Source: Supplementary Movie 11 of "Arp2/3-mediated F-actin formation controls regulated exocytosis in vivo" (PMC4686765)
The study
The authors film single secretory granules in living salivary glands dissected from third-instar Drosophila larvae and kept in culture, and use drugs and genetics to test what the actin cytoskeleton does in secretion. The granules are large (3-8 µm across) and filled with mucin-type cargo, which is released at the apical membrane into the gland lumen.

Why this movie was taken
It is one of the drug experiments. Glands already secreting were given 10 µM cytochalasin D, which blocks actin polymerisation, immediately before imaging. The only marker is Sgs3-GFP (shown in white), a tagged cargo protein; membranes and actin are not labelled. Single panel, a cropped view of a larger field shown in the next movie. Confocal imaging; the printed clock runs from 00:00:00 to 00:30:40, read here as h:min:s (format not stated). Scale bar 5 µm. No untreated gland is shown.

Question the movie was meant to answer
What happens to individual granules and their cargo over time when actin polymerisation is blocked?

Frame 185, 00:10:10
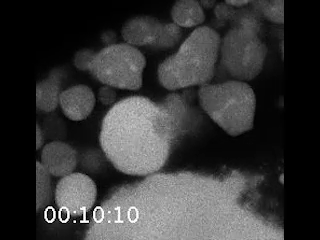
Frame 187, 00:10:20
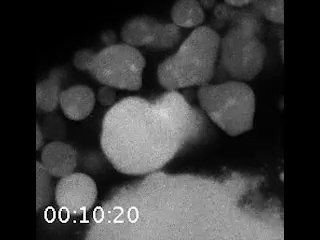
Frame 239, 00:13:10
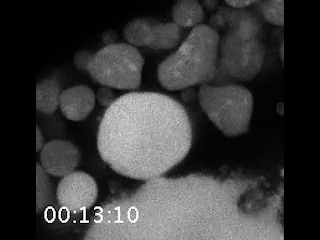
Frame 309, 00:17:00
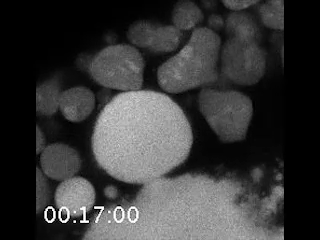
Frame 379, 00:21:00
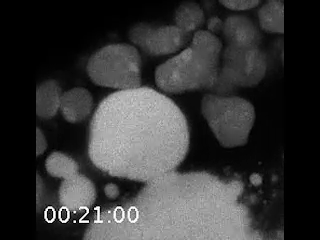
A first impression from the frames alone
Closed granules light up across their whole area within one 10 s step at fusion, before they change much in size. Seen: four dim granules jump in Sgs3-GFP in single clock steps (00:10:20, 00:19:20, 00:26:10, 00:29:50), while other dim granules stay dim. Shrinkage or mixing comes later, and the third granule becomes brighter than the compartment it joins while keeping its own bright patch in place. Inflow of cargo from a dimmer partner cannot by itself give that overshoot. Known: GFP is quenched at acid pH, and mature granules of this gland acidify. Inference: protons leave almost at once while the viscous cargo stays put, so a plain cargo tag also works as a pore-opening reporter, including for granule-to-granule fusion. Rapid decondensation or a local focus change could contribute.

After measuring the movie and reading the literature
Secretory granules light up when they fuse
In a drug-treated fly salivary gland, four of four dim cargo granules nearly doubled in brightness within 10 seconds as each joined a brighter one, probably because the tag stops being dimmed by acid (untested here); the authors already used such an intensity change to time fusion with the cell surface.

The decisive tests, an acid-stable tag, a pH sensor or a pH clamp, cannot be done on these movies, and the one pixel test available, equal-fold gain across one granule, went against pure unquenching. What follows separates the brightening, which is seen, from its cause, which is inferred.

Glue granules of the fly salivary gland acidify as they mature, and acid dims GFP on their cargo (PMC9813115). A closed granule that opens to a less acidic space should light up before its viscous mucin moves.

Four of four dim granules brightened on a single acquisition as each joined a bright neighbour under cytochalasin D (frames 187, 349, 472, 538), 36-80 times ordinary frame noise; non-fusing granules showed no comparable rise. In all three granules that could be outlined, nearly every pixel took part. No partner lost signal beyond error, four of four. That argues against inflow as the sole cause.

The stronger features are rarer. Clear overshoot occurs in one of four: event 3 reaches 182 against 158 and relaxes to 161 in 40 s. It is small in events 1 and 4 and absent in event 2. Event 3 also keeps its bright patch for one acquisition before mixing erases it. Constant size at the step is clean only in event 2, whose summed signal doubles before it shrinks. Event 1 was leaving focus, event 4 started one acquisition early, and its area could not be measured.

The patch in event 3 gained about as many grey levels as the body, where simple unquenching should multiply both; unknown display gamma blunts this. Hydration or decondensation therefore stays open. I put relief of acid quenching at about 70%.

The effect is not peculiar to the drug. Fixed regions show the same jump in an untreated gland at three of three chosen sites and under latrunculin at one. The Arp3 knockdown movie gives one ambiguous step, and its large fused granule is dimmer than closed ones.

The authors knew the signal for apical fusion: Methods and the Supplementary Fig. 6 legend take a change in Sgs3-GFP intensity as time zero, and Fig. 1c,d shows granules brightening. Supplementary Fig. 5a shows this field with dim granules turning bright once joined. Neither direction nor cause is discussed in the text I read. So the reporter idea is largely theirs; what remains is its extension to granule-to-granule fusion and one example of brightening ahead of mixing.

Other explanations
(1) Cargo inflow from the partner, about 5% as sole cause. Against: no partner loss in 4 of 4 and large overshoot in event 3; no gradient falling away from the neck in events 2-4. For: event 2 stays below its partner, so inflow is not excluded there by level alone.
(2) Decondensation, hydration or another ionic change, about 20%. For: equally fast, fits the additive-like gain, and swelling at fusion is known. Against: event 2 did not enlarge in-plane.
(3) Focus shift, under 5% for events 2-4: outlines stay sharp and non-fusing neighbours stay dim. A real contributor to event 1, whose granule was fading out of plane.
(4) Splice, gain or compression artefact, under 1%: controls and partners do not step up, and the full view and independent recordings show it too.

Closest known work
Nearest: PMC4686765 (source, opened): uses an Sgs3-GFP intensity change as the mark of apical fusion and shows brightening in Fig. 1c,d. What is left as new: quantifying it at granule-to-granule fusion, and one example of brightening before mixing.
PMC9813115 (opened passage): Sgs3-GFP dims by acid quenching as glue granules mature. Differs: no recovery at fusion in the passage read.
PMC10501449 (opened passages): same granules, fusion onset defined by swelling and rounding; no GFP step in the passages returned.
PMC10038153 (opened passages): Sgs3-GFP expulsion curves; no brightening noted in the passages read.
PMC11588341 (opened passages): acidification is part of maturation; no fusion flash in the passages read.
PMC11795275 (opened passages): a GFP cargo tag detects sequential compound exocytosis in beta cells.
PMC4474633 (abstract only): acid-to-neutral fluorescence change as an exocytosis reporter in other cells.

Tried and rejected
Set aside by test: splice or gain jump (controls and lumen do not step up), clipping, partner inflow (levels, sums, axial profiles), focus shift for events 2-4. Came out against the pH reading: equal-fold scaling of patch and body was not met. Failed measurement: event 4 area (outline unstable). Narrowed: overshoot is not general (large in 1 of 4), and 'before they change much in size' is cleanly shown in 1 of 4. The step detector found all four events but also drifting debris and movement, so its counts are not rates. Searches 18, 19, 25, 26, 27, 36, 37 showed no paper, by title and opening, describing the granule-to-granule flash in this gland.

